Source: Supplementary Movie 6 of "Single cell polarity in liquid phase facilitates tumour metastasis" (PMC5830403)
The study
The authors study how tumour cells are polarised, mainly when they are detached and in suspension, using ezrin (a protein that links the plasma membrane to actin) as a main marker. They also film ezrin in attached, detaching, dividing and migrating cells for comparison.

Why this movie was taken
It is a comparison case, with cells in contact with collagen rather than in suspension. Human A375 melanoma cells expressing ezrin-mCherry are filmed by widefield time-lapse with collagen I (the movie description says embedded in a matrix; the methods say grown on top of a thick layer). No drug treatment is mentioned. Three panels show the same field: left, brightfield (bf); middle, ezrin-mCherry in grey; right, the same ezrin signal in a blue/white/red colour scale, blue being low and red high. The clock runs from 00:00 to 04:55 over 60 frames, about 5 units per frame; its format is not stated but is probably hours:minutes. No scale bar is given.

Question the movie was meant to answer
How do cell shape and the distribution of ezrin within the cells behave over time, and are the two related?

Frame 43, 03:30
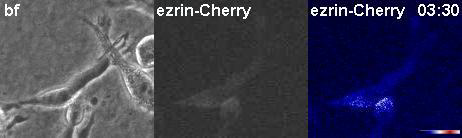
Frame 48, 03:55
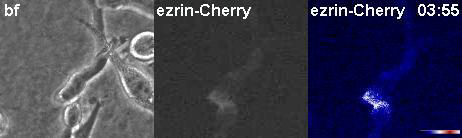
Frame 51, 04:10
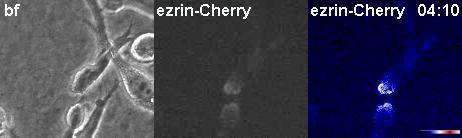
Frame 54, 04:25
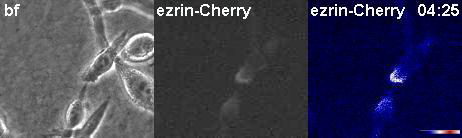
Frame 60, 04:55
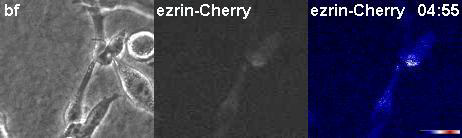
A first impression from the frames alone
Ezrin forms a rear cap within about two frames of tail release, overshoots, then settles to a lower level. Seen: at 03:45 the tail is still attached and the spindle's ezrin is spread through its body. By 03:55 the tail is gone and ezrin has risen sharply at the blunt rear. It peaks at 04:00, the only time the signal clearly reaches the upper part of the scale, and is lower by 04:10. Known: ezrin can bind cortex that actomyosin has gathered. Inference: release of an adhesion under tension may trigger the pole mechanically, with recoil compacting membrane and cortex (the overshoot) before a flow-maintained level is reached. If so, losing one adhesion in an attached cell could start the kind of ezrin pole the study examines in suspended cells. Rear thickening and the overlapping neighbour explain part of the rise at 03:55. They explain less of the edge-enriched crescent that remains once the cells separate.

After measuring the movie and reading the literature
Ezrin crowds into a shrinking cell rear
In one melanoma cell on collagen, ezrin gathers into a bright rear cap within a few frames of the tail letting go, as the authors already report; the cap is briefly brighter at its peak, with no clear matching rise in the amount of ezrin around the rear.

This is one tail release in one cell. The tests that would settle its cause cannot be run here: there is no membrane or volume marker, no myosin perturbation and no second release on collagen. One test I relied on failed on rechecking: the ezrin in the rear before release changes twofold with the choice of box, so I no longer claim that the amount is conserved across release.

Seen: a melanoma cell is stretched between a front anchored among other cells and a long tail. The tail is attached at 03:45 and gone at 03:50, a frame the first reader did not have. The rear is then blunt and only slightly brighter; the crescent builds over the next two frames and persists at least until 04:40. The overshoot is real as brightness: 68 and 66 at 04:00 and 04:05 against a later 55 +/- 2, or 20-23% above. Nothing saturates, and neighbour overlap does not make the peak.

The amount of ezrin around the rear shows no clear matching peak. Within 14 pixels it is 5% and 2% above the plateau at the two bright frames, where a 20% rise would have been obvious. It is 12% above at the frame before (z 2.5), so modest recruitment is not excluded, and tighter circles are too noisy to decide. Total fluorescence does not rise. The cell shortens without a bounce.

Inferred, about 60%: ezrin already in the cell is gathered into a smaller, thicker, rim-enriched rear as it contracts, with the brief peak reflecting packing, folding, shape or focus. Elastic recoil would normally take seconds and cannot be seen at this frame rate.

Release as the trigger is untested. It precedes the cap in 1 of 1 cell, but the neighbour forms a crescent with no visible release of its own at the time, and in Movie 7 ezrin marks protrusion tips before retraction is complete. Of three detachment movies opened, all of another cell line in EDTA, two form a spot at a retracting protrusion, one starts with a preformed pole, and one (Movie 5) brightens then fades, with drift and focus steps.

The source paper already makes the main link, comparing pole formation from retracting protrusions with ezrin accumulation in this movie and in tail retraction (Fig. 2f). It also shows active myosin at poles and their loss with blebbistatin in suspended cells (Fig. 8). Ezrin-rich amoeboid rears and tension-linked rear retraction are published. Only the two-frame peak in one cell is left, so interest is low.

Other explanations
1. Release as the mechanical trigger, overshoot by recoil: ~10%. For: order of events in 1 of 1 cell; a real 2-frame peak. Against: no rebound in length; no clear excess at the f49-50 peak within 14 px; fast recoil would normally last seconds (general knowledge), which these frames cannot see; in Movie 7 ezrin is bright at protrusion tips in frame 1 and brightens while they retract; the neighbour brightens by f39-44 with no visible tail release of its own then and keeps a crescent after separation, though overlap confuses the early part.
2. Contractile switch first, with release and cap both downstream: ~15% as a separate reading, and compatible with the favoured one. For: the bright rear area left of the neighbour fell from 768 to 488 px in f36-44 (the cell also moves through that box). Against: mean brightness there stays 14-17 until release.
3. Rounding and thickening alone, no cortical enrichment: ~10%. Against: rim-weighted crescent that persists. Needs a volume marker.
4. Neighbour overlap: <5% for the peak; it adds to the bright patch in f41-48.
5. Display, saturation or bleaching: <3%.

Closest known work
Nearest opened: PMC5830403 (source): same cap, same movie, same comparison with pole formation and tail retraction. Left as new: only the two-frame brightness peak in 1 cell.
PMC5423224 (review, opened): rounded-amoeboid cells carry an ezrin-rich uropod-like rear that dictates polarity, citing Lorentzen 2011 J Cell Sci, which was not found by search and not opened, so whether it shows a transient peak is unknown.
PMC6863396 (opened): low membrane tension at the rear drives RhoA contractility and retraction in 3D matrix; ezrin T567D accumulates at the rear. Differs: A2780 cells, caveolae as sensor; no tail-release ezrin time course in passages read.
PMC7013973 (opened): active ezrin at the rear correlates with speed; no tail-release event in passages read.
PMC13286362: ERM proteins in blebs. PMC6370915: no match for ezrin or uropod.

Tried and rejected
Conservation of the rear pool across release: withdrawn, since the estimate runs from 5,131 to 10,425 with box edge. Neighbour overlap as cause of the peak: rejected. Saturation, background, display scaling: rejected. Large influx of ezrin: no clear rise within 14 px at f49-50, but +12% at f48 (z 2.5) remains, and the 6 and 10 px tests are too noisy to decide. Watershed sums at f48-49 discarded because the cells touch. Movie 7 overshoot not testable, up to 171 saturated pixels. Movie 5 brightening then fading is weak support because cell total also falls and focus steps occur.

